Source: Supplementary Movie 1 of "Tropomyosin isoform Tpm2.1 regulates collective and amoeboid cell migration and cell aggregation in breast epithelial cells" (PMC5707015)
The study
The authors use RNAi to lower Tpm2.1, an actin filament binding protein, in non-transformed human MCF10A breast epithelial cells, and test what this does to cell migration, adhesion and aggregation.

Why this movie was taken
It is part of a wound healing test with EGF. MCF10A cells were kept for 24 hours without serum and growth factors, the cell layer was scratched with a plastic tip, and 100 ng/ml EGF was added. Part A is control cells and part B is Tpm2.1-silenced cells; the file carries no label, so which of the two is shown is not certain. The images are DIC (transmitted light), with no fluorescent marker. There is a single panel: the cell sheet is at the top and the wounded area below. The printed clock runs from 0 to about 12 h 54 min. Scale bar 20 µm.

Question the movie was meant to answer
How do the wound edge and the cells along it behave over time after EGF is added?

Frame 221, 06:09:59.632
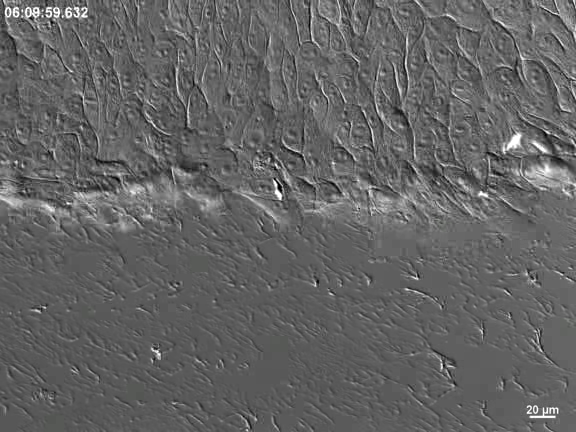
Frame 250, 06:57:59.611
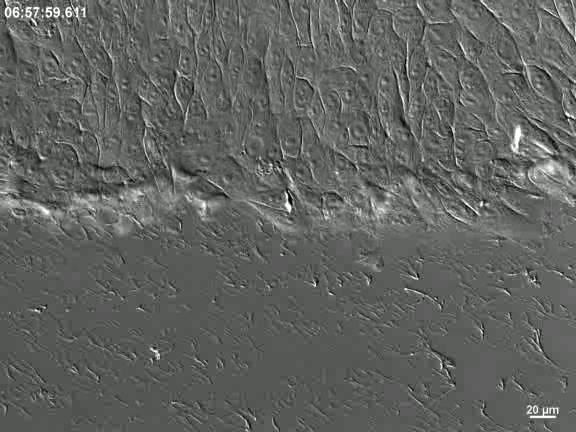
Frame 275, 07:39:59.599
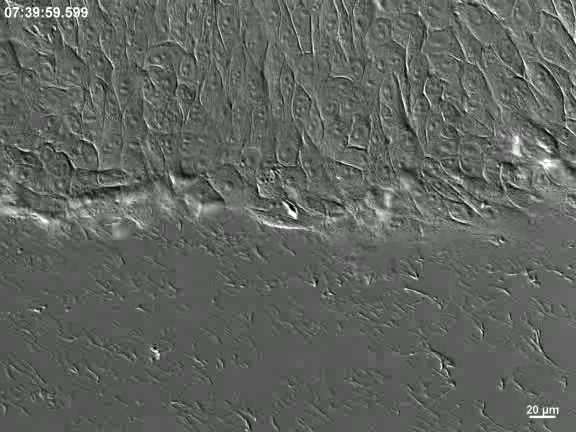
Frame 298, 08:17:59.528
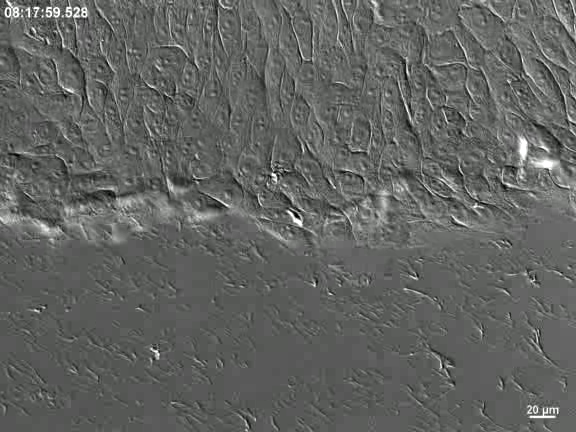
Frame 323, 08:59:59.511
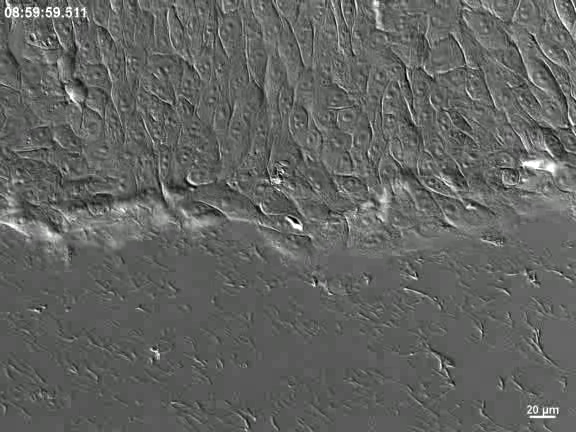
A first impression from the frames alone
A granular body splits from the refractile knot and stays put while the sheet moves past it. Seen: the knot at the margin begins as a dark granular part with a bright part. The granular part separates, and from about frame 275 it holds almost the same place to the end. The bright part and the front go on by roughly 25-30 µm, and follower borders close around it without a visible gap. Inference: two pieces of one structure differ in what they are attached to. The granular piece may be a dying cell or cell remnant still gripping the substrate, which the monolayer goes over, under or around, or which one cell engulfs. The bright piece rides on moving cells. Passing a fixed obstacle without tearing would be a local test of junction strength, a property Tpm2.1 could affect.

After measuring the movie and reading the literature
Cells advance past a stuck wound-edge clump
In one film of a healing breast-cell sheet, a single granular clump at the scratch edge stays almost still for about four hours while the cells on both sides move past it, most likely because it is wound debris stuck to the dish, though what it is was not tested.

What cannot be settled comes first. This is one clump in one transmitted-light film, without a death marker, membrane dye or depth. Its nature, its attachment and any link to junction strength or Tpm2.1 are untested, and a matched test in the companion knockdown film did not find the same behaviour (0 of 4 debris patches).

What is seen is simple. From about frame 330 to 450 the clump moves no more than 1 px forward in 5 of 5 windows, while 16 of 16 usable patches beside it advance. On the dish it moves about 3 µm as the sheet covers about 21 µm over frames 316-460. In the left and centre of the field the only near-still patches, 3 of 156, are those on the clump; on the right side 35 of 93 patches are slow too, so slowness alone is not special. It is not a mark on the dish or a frozen compression block.

The reported split is wrong. In frame 1 the bright body and the granular spots are already about 21 µm apart; the bright body slides in beside them and later travels on with the cells. Nor does holding start at frame 275: the granular spots were already still over frames 49-130. Between 226 and 312 the material went forward and became compact. How far is uncertain, and identity is weakest there, although 12 of 12 tracks return to their start when reversed.

By eye, a follower's edge reaches the clump, a border then wraps below it, and a later edge stops behind it. No gap opens at this resolution. The best reading, about 55% and inferred, is scratch debris or a dying-cell remnant gripping the dish. The main rival, about 25%, is a living cell with a vesicle-rich, pinned rear.

Figure 2H shows that this file is the control. The paper's searched text, the figures viewed and the supplement legends do not mention such debris. The nearest opened paper shows keratinocytes bypassing immobile hair follicles by exchanging neighbours; another shows anchored remnants of dying cells. What is left as new is one cell-sized obstacle in a cultured sheet, a modest case. Membrane dye, annexin V and z-stacks would decide between the readings.

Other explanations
(1) Vesicles inside one living cell with a pinned rear (about 25%). For: from frame 336 the clump sits in the rear-left corner of one outlined cell whose front moves on, with the border behind it staying near y=163. Against: granular material was there from frame 1 and nearby borders change in turn. Needs a membrane dye.
(2) Engulfed by a neighbour that stays put or still anchored (about 10%). For: loose-to-compact change. Against: engulfed material should normally travel with its cell.
(3) Different vesicle clusters in turn (about 9%). For: track starts diverge in 240-312 and chained r falls to 0.42-0.43 near frames 264-274. Against: 12 of 12 chains return within 2 px; from 330 on direct matches hold.
(4) Dish or optics mark or codec freeze (<1%): checks.
Junction strength and Tpm2.1: untested. This is the control movie (figure 2H), one field, one clump; passing an obstacle by neighbour exchange need not load any junction.

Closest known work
Nearest: PMC7723264 (opened): in mouse skin scratch wounds basal keratinocytes bypass immobile hair follicles by exchanging neighbours without changing direction. Same: a migrating epithelium passes a fixed obstacle. Differs: in vivo, large anatomical obstacle, many tracked cells. Left as new: a cell-sized clump of wound-edge material as the obstacle, in a cultured MCF10A sheet, one case.
PMC12528690 (opened): dying adherent cells leave a membrane footprint anchored to the substrate that rounds into vesicles and can be engulfed. Same: anchored granular remnant (if ours is one). Differs: induced apoptosis, no migrating sheet.
PMC3857248 (opened): thermomechanical damage of HUVEC layers with debris left in place; no debris tracked against sheet motion.
PMC3167843 (opened): scratch versus damage-free denudation; debris as a signal, not an obstacle.
PMC3022573 (a check returned only the title block; abstract opening): efferocytosis by mammary epithelium.

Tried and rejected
Claim that knockdown debris repeats the effect: dropped, since a matched test found it in 0 of 4 debris patches. A fixed value for the frame 226-312 shift: dropped, since it depends on granule and step length. Granularity-weighted centroid followed a preset path and wandered; not used. Zero-shift correlation did not discriminate (clump 0.50, neighbour maximum 0.53-0.55). Direct matching failed for frames 90-216. Cumulative dy in the near columns at 12-frame hops agrees with the sheet value, but some neighbour matches at longer lags failed. A nucleus track ended against the clump and was discarded.

